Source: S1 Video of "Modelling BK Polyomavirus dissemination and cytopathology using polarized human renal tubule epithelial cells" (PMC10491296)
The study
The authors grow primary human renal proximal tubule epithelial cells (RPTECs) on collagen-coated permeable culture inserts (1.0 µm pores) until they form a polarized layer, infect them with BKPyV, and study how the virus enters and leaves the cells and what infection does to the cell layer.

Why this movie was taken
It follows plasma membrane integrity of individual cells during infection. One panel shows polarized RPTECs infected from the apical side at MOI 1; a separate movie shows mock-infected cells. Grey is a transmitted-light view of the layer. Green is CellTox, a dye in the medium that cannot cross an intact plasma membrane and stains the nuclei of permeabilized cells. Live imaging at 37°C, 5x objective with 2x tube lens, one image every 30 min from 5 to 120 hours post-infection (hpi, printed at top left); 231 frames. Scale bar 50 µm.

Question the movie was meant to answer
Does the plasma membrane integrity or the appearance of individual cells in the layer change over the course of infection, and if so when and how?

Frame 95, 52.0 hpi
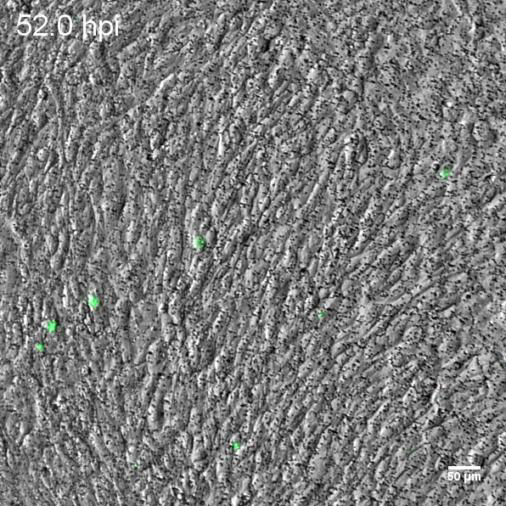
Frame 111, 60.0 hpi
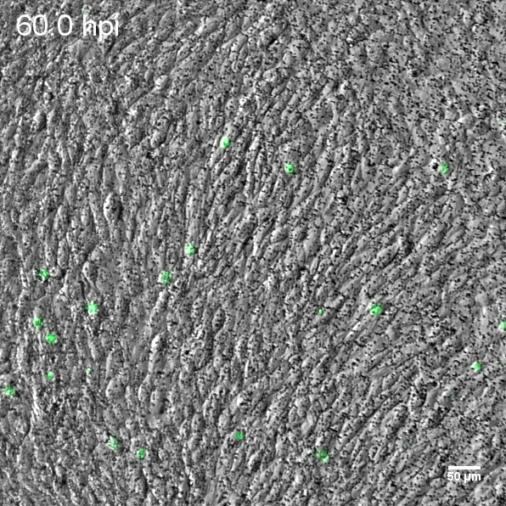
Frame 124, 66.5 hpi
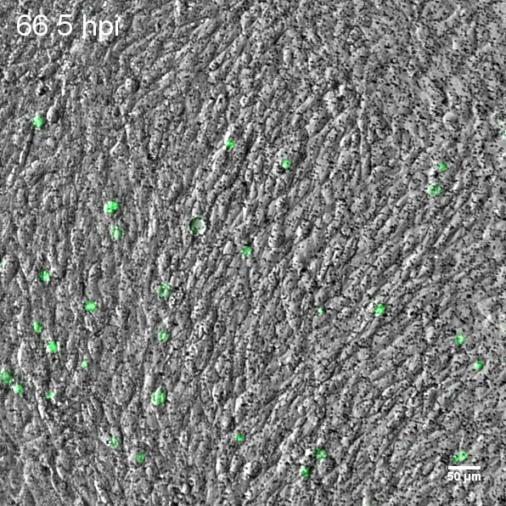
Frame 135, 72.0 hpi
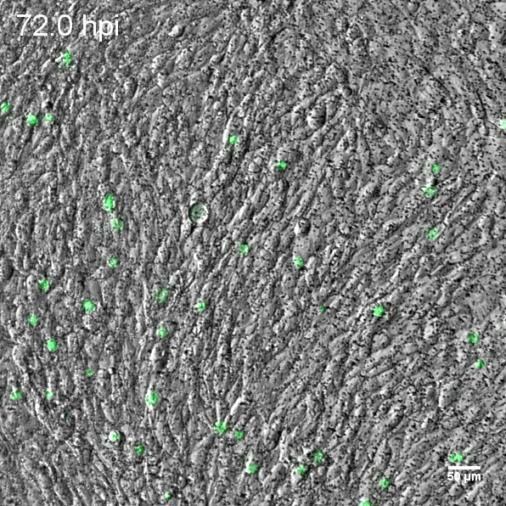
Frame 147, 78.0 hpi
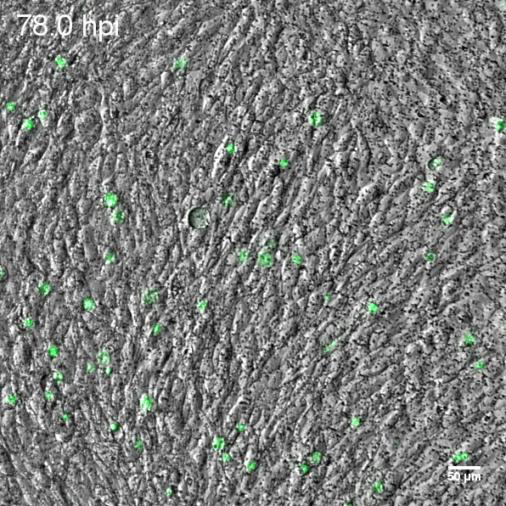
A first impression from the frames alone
Already permeabilized cells inflate into long-lived spheres, hours after CellTox has entered. Frames: the cell admits CellTox at 49.0 hpi, starts to balloon at about 61.5, exceeds 30 µm with reversed shading and weak diffuse stain, lasts more than a day, and vanishes between 99.0 and 99.5, leaving a compact stained spot. Others repeat parts of this. Knowledge: osmotic inflation needs a closed barrier, so a sphere growing after a dye-sized breach is paradoxical. Inference: the plasma membrane partly resealed, a separate blister detached, or the sphere is the nucleus or its envelope swelling as chromatin disperses, which would explain stain filling it thinly. If it encloses virions, its burst would be a delayed, packaged release.

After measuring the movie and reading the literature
Dead infected kidney cell balloons, lasts, then collapses
In one movie, one cell in a virus-infected kidney layer swelled about 12 hours after a death dye had entered it, stayed a clear sphere 31-36 µm wide for about a day and a half, and collapsed within half an hour, leaving a dye spot as bright and compact as before.

What is seen is one cell. Left of the middle it takes up CellTox by 49.0-49.5 hpi and keeps a compact bright nucleus for about 12 hours. At 61-62.5 hpi a clear body forms at that spot and rounds into a sphere, 26 µm wide at 64.5 hpi and 31-36 µm from 72 to 99 hpi, shaded opposite to its neighbours. It is there at 99.0 hpi and gone at 99.5 hpi, leaving a compact stained spot.

The full sequence was found in 1 cell of 1 movie. A low-left cell shows a small ring after staining but fades without recompacting; rings on the right and at upper left are partial. One cell swelled before staining. A stain screen flagged 2 of 234 infected tracks, these two cells, and 1 of 58 mock tracks, which has no sphere. So dimming alone is not specific, and the event is too rare for its absence from mock to mean much. The other two movies are too short.

What is not shown is the cause. No membrane marker, z-stack or virus label covers this cell. Stain peak falls about 3.5-fold while total is roughly conserved (6425 before, 5402 in the late sphere, 6112 after), and the original peak returns in one frame. Dilution of DNA would give this. So would the same compact nucleus seen out of focus: blurring it with a 31 µm disc fits the profile as well as a filled ball, and the authors' z-stack shows stained nuclei lying 10-20 µm above the layer and blurred at its focus. Against optics alone, defocus would need about 56 µm. Colour compression prevents a finer test.

The stated paradox is weak: dye entry does not mean proteins escape, as Ninj1-deficient fibroblasts show. Swelling driven by trapped large molecules is the simplest inference. A vacuole or dome of a neighbour around the corpse remains a real rival.

The source paper already reports 'cell ballooning and lysis in real-time' here, and membrane ballooning in shed cells; its Figs 5-8 do not give the order. What is left as new is the timing in a single cell: dye first, balloon half a day later, collapse after a day and a half. The nearest single-bubble death that I opened has the reverse order. I judge this an unusual case of known necrotic ballooning, with mechanism unproven.

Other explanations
1. Swollen nucleus or envelope with dispersed chromatin (about 15%). For: stain overlaps the sphere, total conserved, a ball fits (but 37 µm wide with a 3 px blur). Against: a fifth to a third of the excess green lies outside the fitted rim in most frames, and the original compact peak returns in one frame. Chromatin-gel collapse could rescue it.

2. Corpse inside or beneath a vacuole, dome or ballooned neighbour (about 25%). For: reversed shading fits a low-index cavity in denser cytoplasm; a bright crescent borders the sphere at frames 161-189; a compact corpse reappears. Against: onset at the stained spot, stain centred within about 0.5-2.7 px. Not testable without a membrane marker.

3. Resealed plasma membrane before swelling: untested; CellTox already bound to DNA cannot report resealing. Part of the novel case.

4. Gas bubble, debris or image artefact (below 5%). A real air bubble in the mock movie is black with a bright centre; the sphere grows over frames and moves with the stain. Colour compression distorts stain shape, not the grey-level sphere.

5. Packaged virion release: no virus label in any movie; speculation.

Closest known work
Nearest: PMC10491296 (source, opened): ballooning and lysis in this same movie. Left as new: in 1 cell the dye came about 12 h BEFORE the balloon, which lasted about 37 h and ended in one step with a compact stained spot.
PMC10657445 (opened, passages): Ninj1-deficient fibroblasts in secondary necrosis are Sytox positive with reduced LDH release; swelling activates NINJ1. Same: small-dye entry separable from large-molecule loss. Differs: no polyomavirus; no day-long sphere in the passages read.
PMC4480731 (opened, passages): one bubble per cell after UV and cold shock. Differs: bubble precedes propidium iodide uptake, attributed to gas, much faster.
PMC11913443 (opened for balloon, bubble, swollen, ghost): no match.
PMC12779560 (abstract only): ballooning in necroptosis without SIGLEC12; different death route.
PMC7650553 (abstract only): SV40 vacuolization, cell death and release; vacuoles rather than a post-dye sphere.

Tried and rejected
Sphere counting by template: swamped by noise at low threshold (2248 and 428 groups); the stricter form ranked the main sphere first but did not clearly recover the small ones and hit unstained sites. Stain-track screen: flagged 5 of 234 infected and 6 of 52 bright mock tracks for peak loss, but most simply faded; with total kept, 2 infected and 1 mock. The infected candidate at (93,360) looked like ordinary fading, crowding or track mixing, with no sphere, and the mock one had no sphere. Stain map inside the sphere: spoiled by colour blocks. Fill versus out-of-focus nucleus: both fit. Pure defocus: needs about 56 µm. Sums after frame 196: contaminated by a neighbour. Gas bubble: excluded by appearance.

